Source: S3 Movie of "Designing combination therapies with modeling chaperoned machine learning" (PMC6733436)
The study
The authors build a computational model of how individual cancer cells live or die when given the DNA cross-linking drug cisplatin, alone or together with TRAIL, a ligand that binds the DR4/5 receptors. They test the model's predictions by live imaging of single human colon cancer cells.

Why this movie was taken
It is the combined-treatment condition of a set of three movies; the other two show cisplatin alone and TRAIL alone. The cells are HCT116 p53-VKI, in which one p53 allele is tagged at its own locus with the fluorescent protein Venus. Phase contrast (grey) shows cell shape, which the authors use to score cell death; yellow is p53-Venus, displayed at the same contrast in all three movies. The line also carries a nuclear mCerulean marker, which the caption does not list as displayed. Cisplatin (6.25 µM) and TRAIL (25 ng in the caption; 25 ng/ml in the paper's dose-response experiment) are added at 1.5 h. Single field, one image every 15 min for 74 h, clock at top left, scale bar 30 µm.

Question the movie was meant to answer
How do p53-Venus signal and the fate of individual cells change over time under the combined treatment, and when do any changes occur?

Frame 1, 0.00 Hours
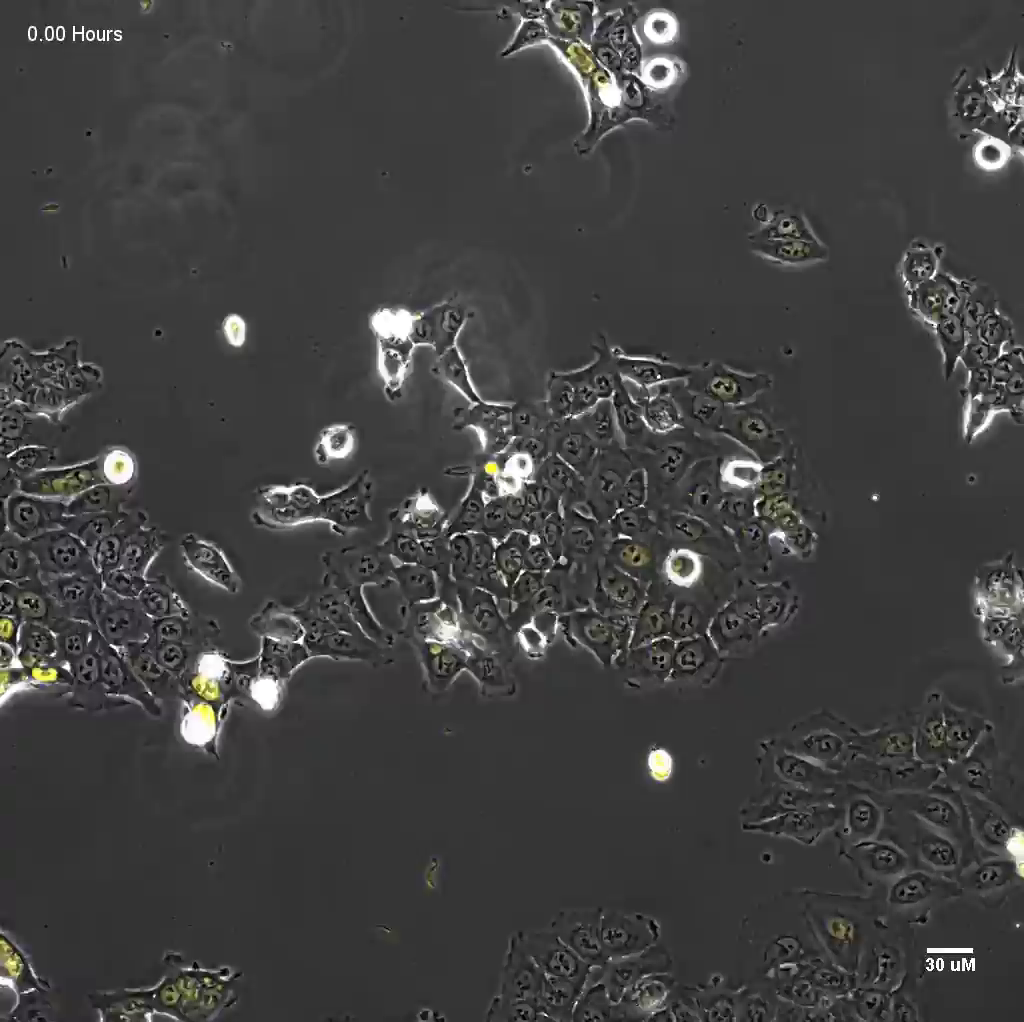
These HCT116 colon cancer cells grow as flat epithelial islands, and Venus on one endogenous p53 allele reports how much p53 protein each cell holds. In unstressed cells, MDM2 normally keeps p53 scarce by marking it for degradation. Cisplatin cross-links DNA and stalls replication, and the resulting damage signalling stabilises p53, which can induce p21 to arrest the cycle or PUMA, BAX and DR5 to favour death. TRAIL takes another route: it clusters DR4/5 and activates caspase-8, which in HCT116 needs mitochondrial amplification through Bid to kill efficiently. The experiment asks whether and when these two inputs converge in individual cells.

Drugs arrive at 1.5 h, so this is the baseline. Most cells are spread and in contact with neighbours, with intact nuclei, distinct nucleoli and p53-Venus barely above background. A few scattered nuclei are already clearly brighter, probably from spontaneous damage or replication stress, so the population starts out heterogeneous. Some cells are rounded and refractile; one frame cannot separate mitosis from death or loose attachment. The most intense signal sits in compact, rounded bodies and debris, where autofluorescence of dying cells is a likely contributor, so I would not read it as p53 induction.

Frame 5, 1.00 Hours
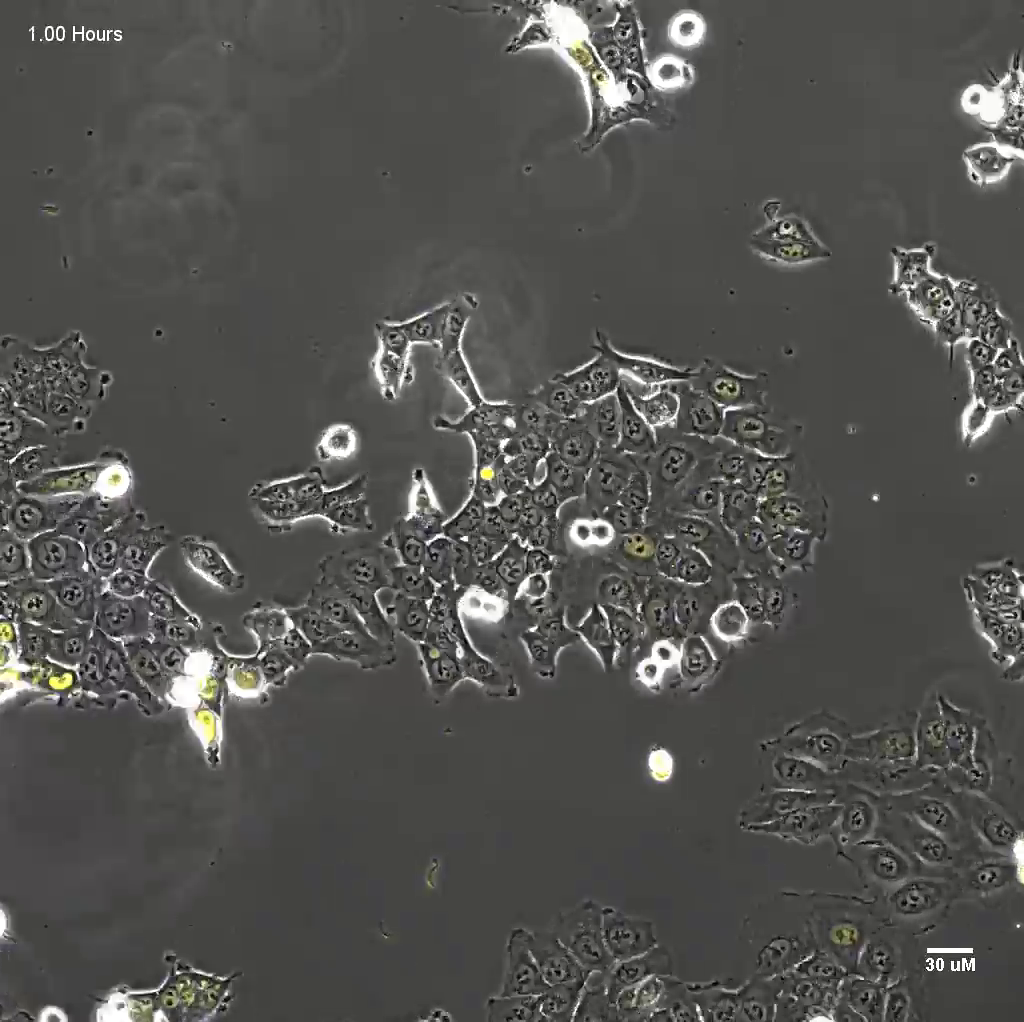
The population is still proliferating without drug, which arrives half an hour from now. Several of the rounded cells can now be identified as mitotic. The one beside the moderately p53-bright nucleus in the large island split within 15 min, and its daughters then flattened back into the sheet. Nearby, another cell rounded up by 0.50 h, was elongating at 0.75 h and is now a pair of daughters; two more cells in the same island go from single spheres to doublets between 0.75 and 1.00 h. Rounding probably reflects cortical tension and loosened adhesion giving the spindle room, so rounding alone cannot be scored as death.

p53-Venus stays low in most nuclei, and the same few brighter nuclei persist, showing a stable difference between cells rather than a spreading response. A refractile clump leaves the small cell bridge by 0.75 h, exposing attached, intact cells beneath; it was probably loose or dead cells shed before treatment.

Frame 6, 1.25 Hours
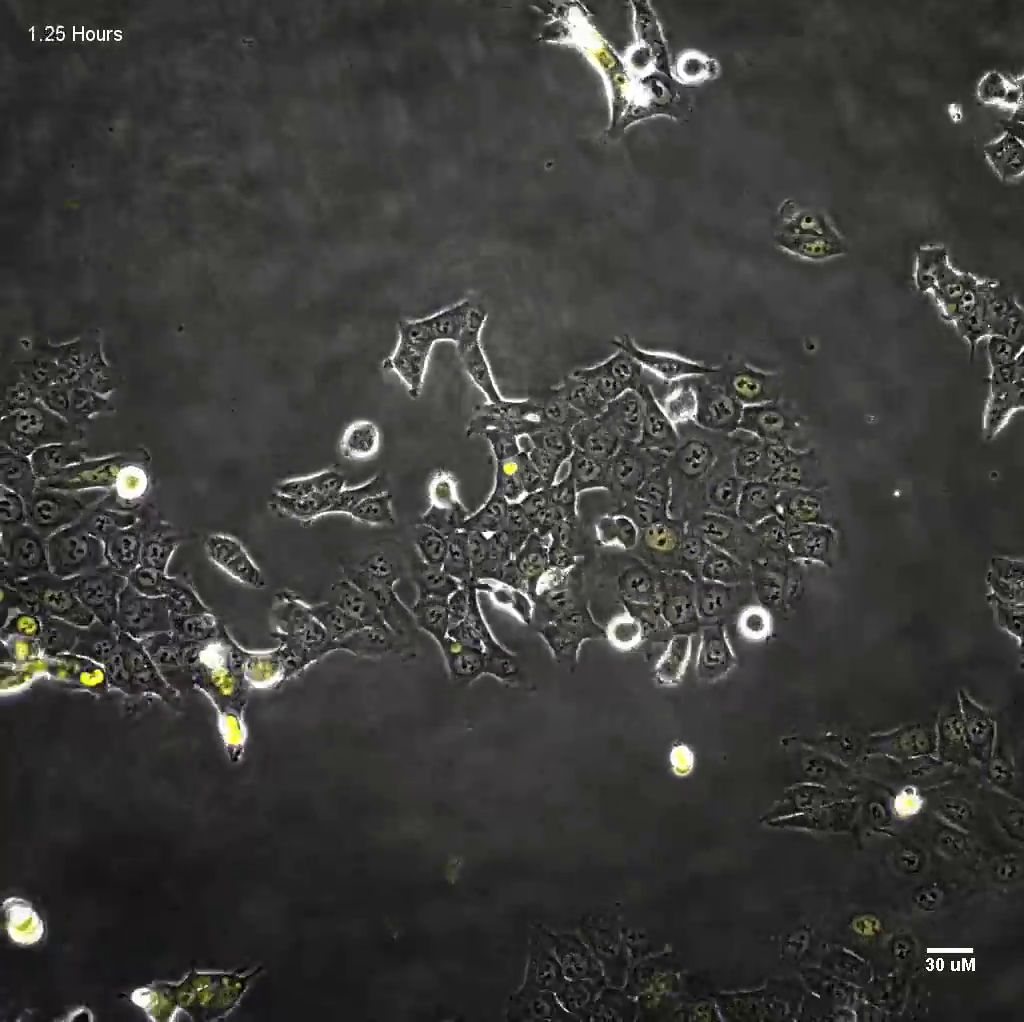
The cells are still completing divisions, with no sign of a drug response. In the large island, the daughter pairs seen at 1.00 h are losing their rounded, refractile shape. The pair beside the p53-bright nucleus is dimming and settling, and the lower pair has stretched out along its neighbours, as adhesions probably re-form after mitotic exit. Another cell at the lower margin has newly rounded and one nearby remains spherical; both are probably in mitosis, though neither has yet divided.

The whole field shifts, the background changes, and loose bodies come and go: part of the refractile clump on the cell bridge has left, and a bright body now lies over the lower-right island. This suggests the dish was handled, possibly for drug addition, although the stated time is 1.5 h. Attached cells keep their shape and contacts. p53-Venus looks slightly stronger in nuclei that were already bright, but the background change makes this unreliable as evidence of induction.

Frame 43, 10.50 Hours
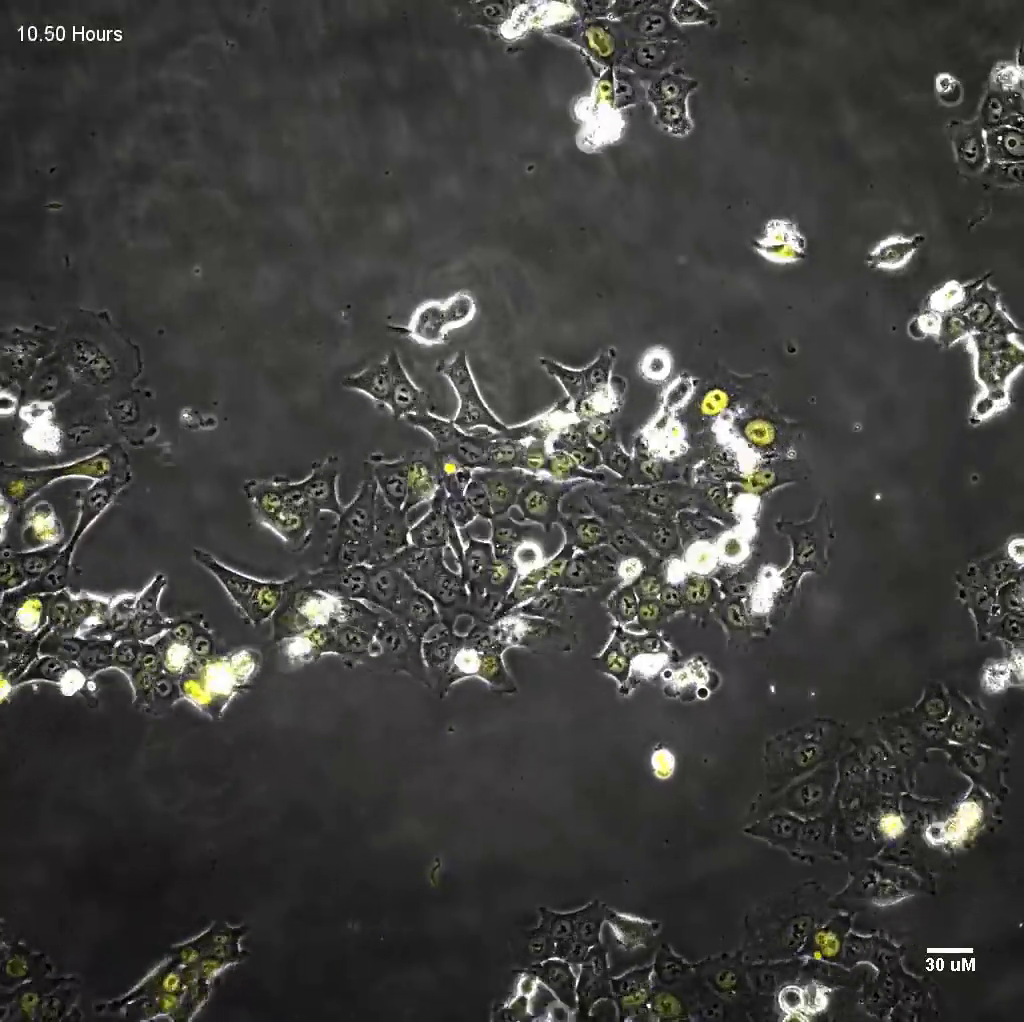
The two drugs now appear to act on different clocks: a first wave of death is under way while p53 is still building. By about 4 h, little more than 2 h after addition, refractile cells at the lower margin of the large island have become lumpy. By 6 h they are a blebbing cluster that never re-spreads, unlike the earlier mitotic cells. More deaths follow, leaving a chain of shrunken, refractile bodies and gaps through the island's outer side by 10.50 h. Smooth spheres remain ambiguous.

p53-Venus rises more gradually and unevenly. The brightest nucleus, at the island's upper outer edge, is already climbing at 2 h and increases nearly threefold between 2 and 10.50 h; its rise began around or before drug addition, so it may be partly spontaneous. A second edge nucleus follows from about 6 h, and many others are moderately raised by 10.50 h while neighbours stay dim. The brightest nuclei belong to attached cells, whereas several early deaths arose among p53-dim cells: in the isolated pair, the dimmer member collapses first and its brighter partner is still only contracting. High p53 is therefore apparently neither required nor immediately lethal. In the TRAIL-only field refractile corpses also accumulate in these hours with little p53 change, while the cisplatin-only field has few corpses and rising p53, so TRAIL–caspase-8 is the likelier cause of the early killing.

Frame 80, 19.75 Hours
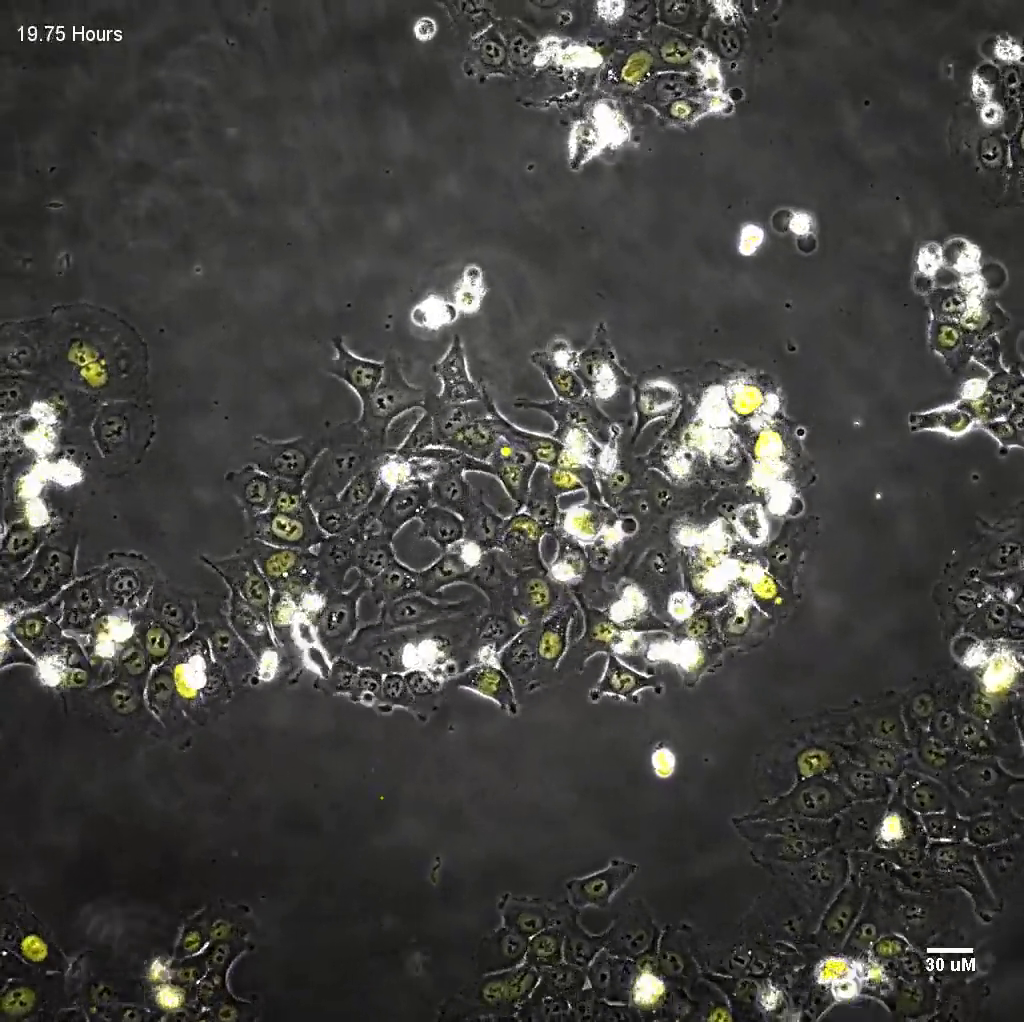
The population is now splitting into cells that die and cells that survive with raised p53. Apoptosis continues steadily rather than in one burst: shrunken, blebbing bodies accumulate along the large island's outer side. In the isolated pair, the p53-dimmer cell has swollen blisters by about 12 h, and its p53-brighter partner holds on until it rounds and condenses at about 16 h. The smooth doublet above the island also ends as blebbing fragments, so some ambiguous spheres were dying. New smooth doublets at 12 and 18.25 h suggest that a few cells still divide.

p53-Venus keeps rising in attached cells. A very flat cell at the left with two touching nuclei starts to brighten at about 12 h, one nucleus ahead of the other, and its signal rises more than sixfold by 19.75 h. Most nuclei in the largely intact lower-right island are now faintly positive. This fits accumulating cisplatin damage, with p21 arrest possibly holding survivors flat. The brightest edge nucleus stayed attached and smooth until about 16.5 h, but refractile bodies now crowd it and its neighbour, so their fate is unclear. p53 level alone still does not sort the dying from the living.

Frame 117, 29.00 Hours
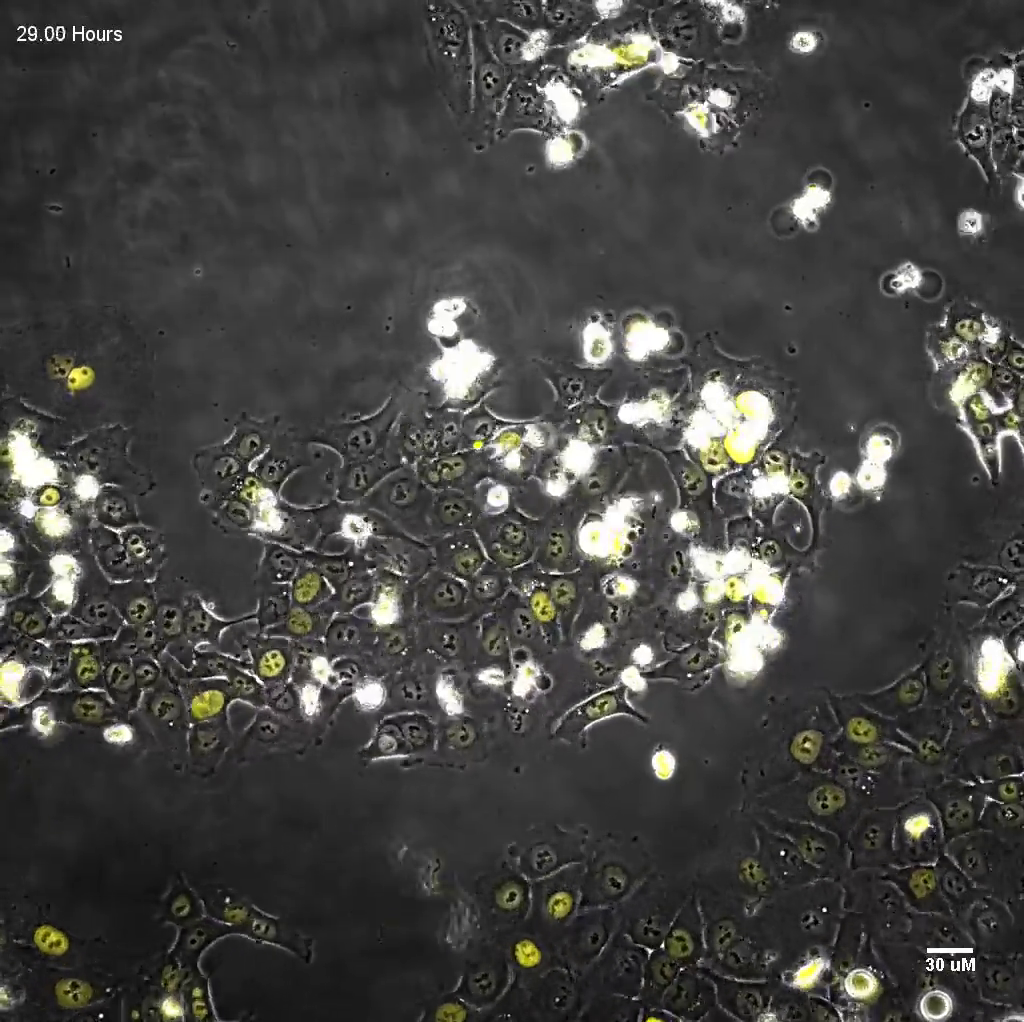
The survivors are settling into a sustained p53 response while apoptosis continues beside them. p53-Venus rises in many nuclei of the lower-right and lower-middle islands, whose cells stay flat and attached. Two strongly p53-positive cells at the lower left also persist throughout, so high p53 is tolerated for at least nine hours. Ongoing cisplatin damage signalling, with p21 arrest, probably explains this state, but neither is measured here. The response is not fixed in every survivor: in the flat cell at the far left, p53-Venus peaks at about 25–27 h and then begins to fall, one of its two nuclei fading well ahead of the other.

A faintly p53-positive cell at the large island's upper edge is flat at 24.5 h, starts to collapse into a refractile mass by about 25 h and is irregular and broken by 27.5 h. More refractile bodies appear inside the island, so death is still asynchronous. Some detached bodies carry clear blisters, suggesting that their membranes are failing in secondary necrosis. Old corpses hide any change in death rate.

Remaining cells spread across several gaps, keeping the sheet largely continuous. Just below the upper edge, a p53-low cell is spherical at 26.5 h, elongates at 27.25 h and re-spreads by 28 h, so probable mitosis still occurs. Other new spheres remain unscored.

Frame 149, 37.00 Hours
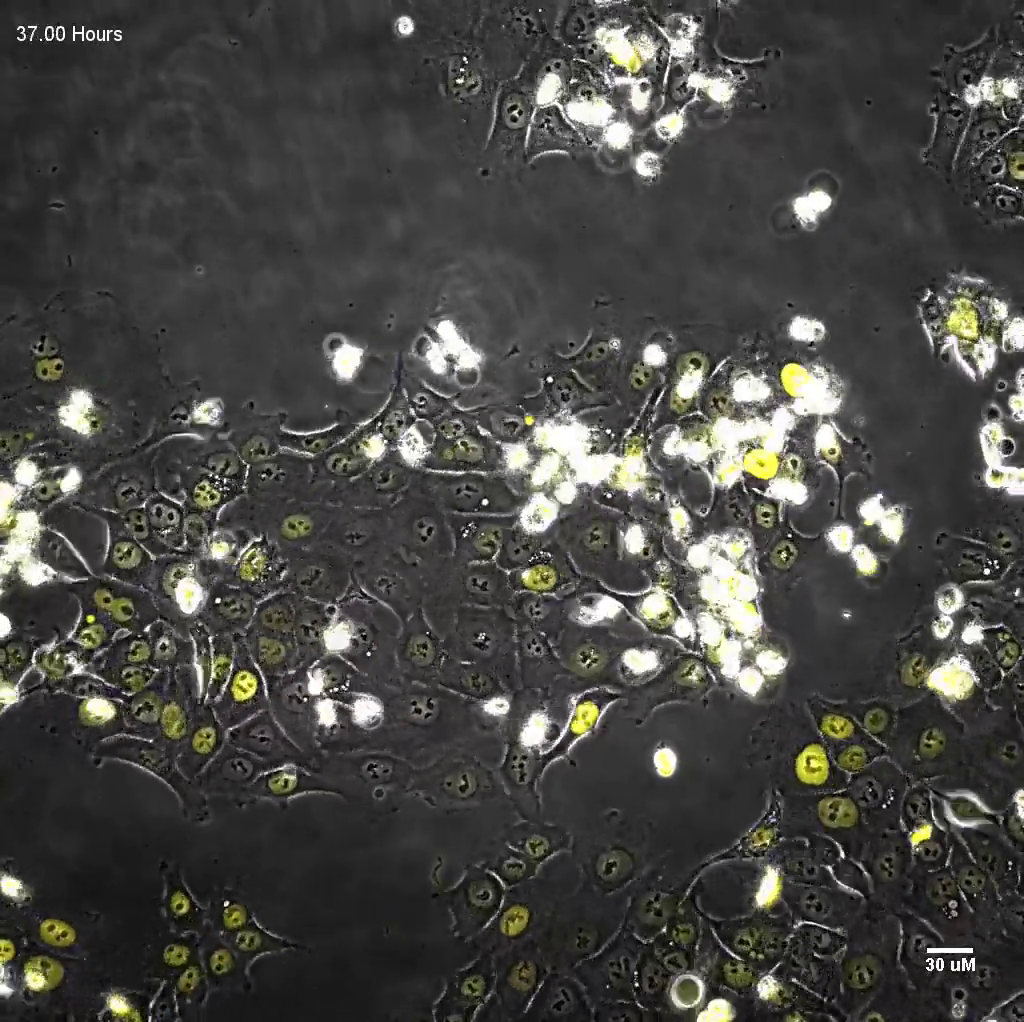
The survivors' p53 response is now diverging, with some cells raising p53 further while others let it fall. p53-Venus strengthens in several flat cells of the lower-right island and the small lower-left group, and in a spindle-shaped cell at the large island's lower margin that was faint at 29 h. In the very flat, two-nucleus cell at the far left, the dimmer nucleus is almost dark by 31 h and the brighter one falls from 29 h to less than half by 34 h, then levels off. The cell stays spread and its nucleoli stay sharp, so this is probably a real decline through MDM2 feedback or partial lesion repair rather than loss of focus.

The two brightest outer-edge nuclei, whose fate was unclear, remain smooth and whole as the bodies around them shift, so strong p53 may be tolerated for over 30 h.

Death continues: the tapered end of the small right-hand island breaks into blistered bodies by 35–37 h, while the rest of that island crowds into a granular, p53-positive mass whose fate cannot be read. Meanwhile, spreading survivors close the gap to the left-hand cells; migration and enlargement could both contribute.

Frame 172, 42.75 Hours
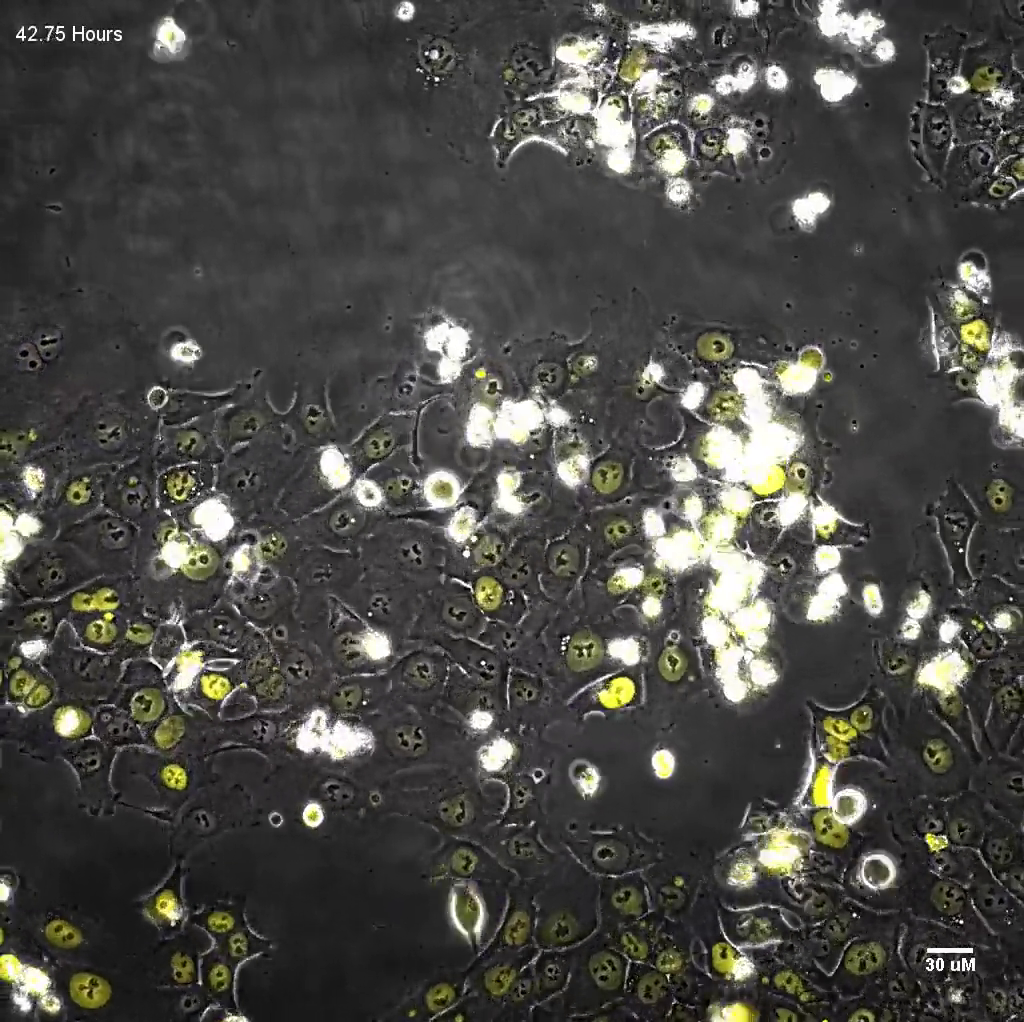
Death is now reaching deeper into the p53-positive survivors. In the lower-right island, long largely intact, a p53-bright region becomes a growing refractile mass between about 39 and 42.75 h. Its most strongly positive nucleus stays smooth and open until 42.25 h, then within 15 min is a narrow crescent beside a newly rounded cell as a gap opens at that edge. That cell may be entering apoptosis or only being squeezed. One lower-left p53-positive cell also shrinks and turns refractile.

Late losses could reflect slow build-up of p53 targets such as PUMA or DR5. Peak level may not be what decides: in other work on single cells given cisplatin, peak p53 was similar in dying and surviving cells, and it was early, fast accumulation that went with death (reviewed in PMC5556027). Consistent with level alone not being lethal, the bright cell at the large island's lower margin changes from spindle to polygonal while staying attached. p53 in the far-left flat cell, on a plateau until about 41 h, now falls almost to background.

The upper outer-edge nucleus is lost among bodies from about 39 h, fate unknown. In the small right-hand island, distinct nuclei are visible within the granular mass, so some of its cells are alive.

